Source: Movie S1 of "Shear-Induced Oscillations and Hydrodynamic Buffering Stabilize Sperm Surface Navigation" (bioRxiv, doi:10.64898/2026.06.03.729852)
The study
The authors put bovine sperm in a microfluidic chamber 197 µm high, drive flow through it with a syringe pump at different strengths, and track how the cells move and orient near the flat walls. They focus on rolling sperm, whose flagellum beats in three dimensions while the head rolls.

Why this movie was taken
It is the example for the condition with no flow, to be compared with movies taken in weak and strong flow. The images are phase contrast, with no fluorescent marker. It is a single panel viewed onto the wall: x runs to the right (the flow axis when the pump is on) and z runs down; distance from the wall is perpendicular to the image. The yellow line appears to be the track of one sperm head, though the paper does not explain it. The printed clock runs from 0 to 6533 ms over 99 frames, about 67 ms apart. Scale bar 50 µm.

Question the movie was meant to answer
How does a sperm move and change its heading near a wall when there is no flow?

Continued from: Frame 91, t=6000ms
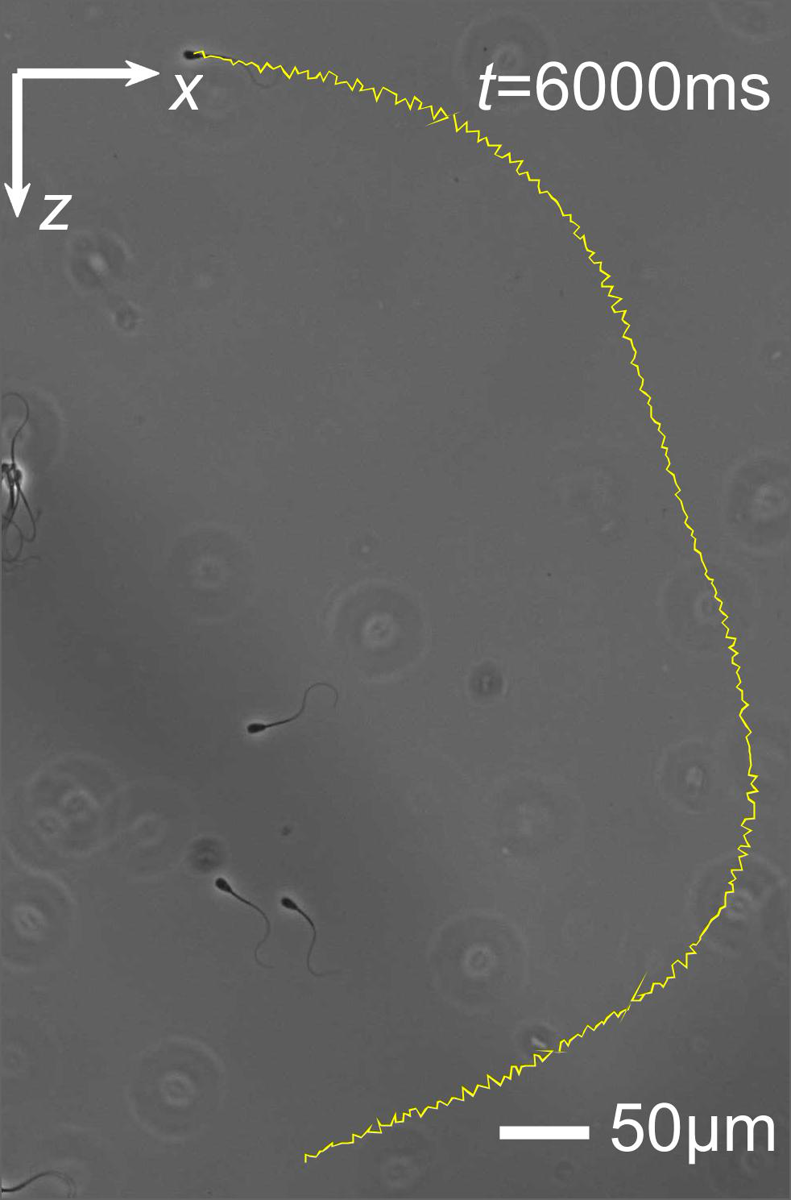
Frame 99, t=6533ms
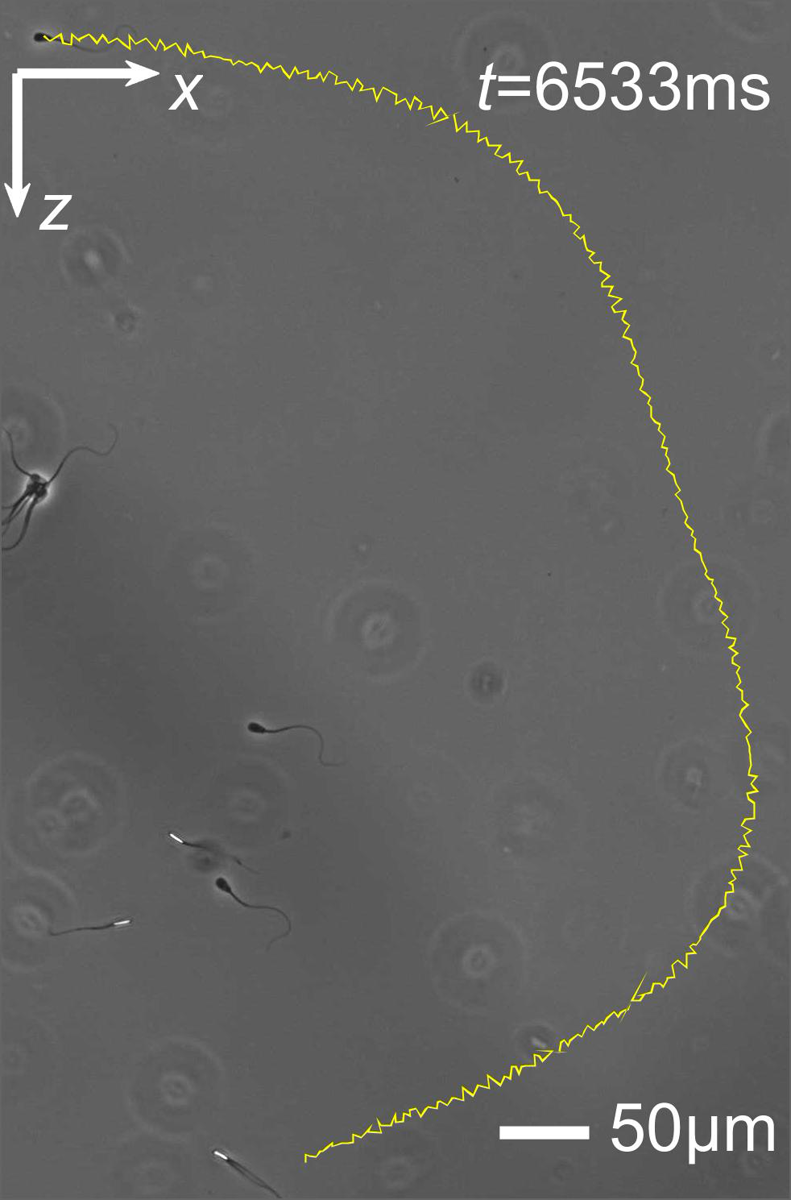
The marked sperm ends on a nearly straight run toward −x, its steering torque almost gone again at undiminished thrust. It swims about 80–85 µm in 533 ms, near 155 µm/s, turning only 5–8° further anticlockwise, while its head alternates between thin, bright and broad, dark views as it rolls. Over the movie it has turned through about 150° in bouts of one sign. That fits a handed but variable bias, probably from a chiral beat near the wall; the frames cannot resolve wall distance or beat handedness directly.

The second rolling sperm keeps bending anticlockwise, by perhaps 20°, and passes within about 15 µm of the lower tethered head, in projection, without sticking. A third roller enters toward +x on a nearly straight path and another swimmer enters toward −x and −z, so headings stay unaligned without flow.

The upper tethered sperm swivels another 30–35° clockwise. The lower one shows no clear net rotation while the free sperm swims past it; the flow from that neighbour's beat could be opposing its turn, though a chance pause is as likely. The cluster rotates another 30–40° or more clockwise and drifts only about 15 µm, its flagella still yielding more torque than thrust.

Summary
Each sperm propels itself: dynein-driven bends pass down the flagellum, viscous drag turns them into thrust, and the three-dimensional beat rolls the head. With no flow, the marked sperm held about 145–160 µm/s throughout, travelling roughly 1 mm, while its head alternated between broad, dark and narrow, bright views. Its heading changed in bouts. It ran nearly straight toward +x until about 867 ms, bent anticlockwise, most sharply (about 55° per second) at 1533–2400 ms, then ran almost straight at about 3000–3900 ms. It turned the same way again at about 4000–5500 ms and ended almost straight toward −x, having turned through about 150°. A handed bias of varying strength is the likely cause, though its mechanism was not seen.

Other rollers swam at similar speeds in various directions. Two sperm, probably stuck to the wall by their heads, swivelled in opposite directions, their thrust unable to carry them forward. The joined cluster turned clockwise through more than a full turn, its heads leading round a loop about 50 µm across in about 5 s, at only some 30 µm/s. A small bundle with aligned flagella instead swam off near 140 µm/s, so arrangement probably decides how much thrust survives.

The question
The movie answers this partly. Without flow, the marked sperm swims steadily while rolling, along a smooth curved path that alternates nearly straight runs with turns of one sign. The 1533 and 3600 ms frames bracket the first bend, 3600 to 5133 ms includes a straight run and the second bend, and 6533 ms shows the whole arc. Free swimmers share no common heading, as expected without shear. The other two free swimmers followed for more than a second also turned anticlockwise, one by about 20° in 3 s and one by 60–70° in about 1.5 s, which favours a shared handedness over random reorientation.

The authors' legend calls this circular swimming due to the rotlet dipole effect: head and flagellum counter-rotate, and the nearby wall turns that into a steady steering torque. The single turning sense fits, but no full circle is completed, the curvature varies, and wall distance and beat chirality are not visible, so the movie cannot show the mechanism. Three tracks cannot show that such turning is typical; another study saw no circular trajectories at zero shear and took this as a sign of capacitated sperm (PMC4031982).

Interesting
1. The tethered sperm swivel oppositely, the upper clockwise through more than a full turn, the lower anticlockwise by roughly half a turn. They may be stuck by opposite head faces, which would mirror an asymmetric beat relative to the wall. In mouse sperm the visible face does set the spin direction (PMC4354980), and most bovine sperm rotate once tethered (PMC8387022). The opposite rotation is clear, the cause here a guess. High-speed imaging with a marker for one head face could test it.

2. The marked sperm's turning weakens and returns without a clear speed change. Steering may therefore vary separately from thrust, through wall distance, beat asymmetry or calcium signalling. I am moderately confident in the pattern, not the cause. Three-dimensional tracking of flagellum and wall distance, with calcium imaging, in many cells could separate these.

3. The cluster circles clockwise, opposite to the free swimmers. Its arrangement of flagella may set the direction, or the beat's handedness may do so. The rotation is clear, but this is one cluster. Comparing rotation direction with cell arrangement across many clusters would test it.

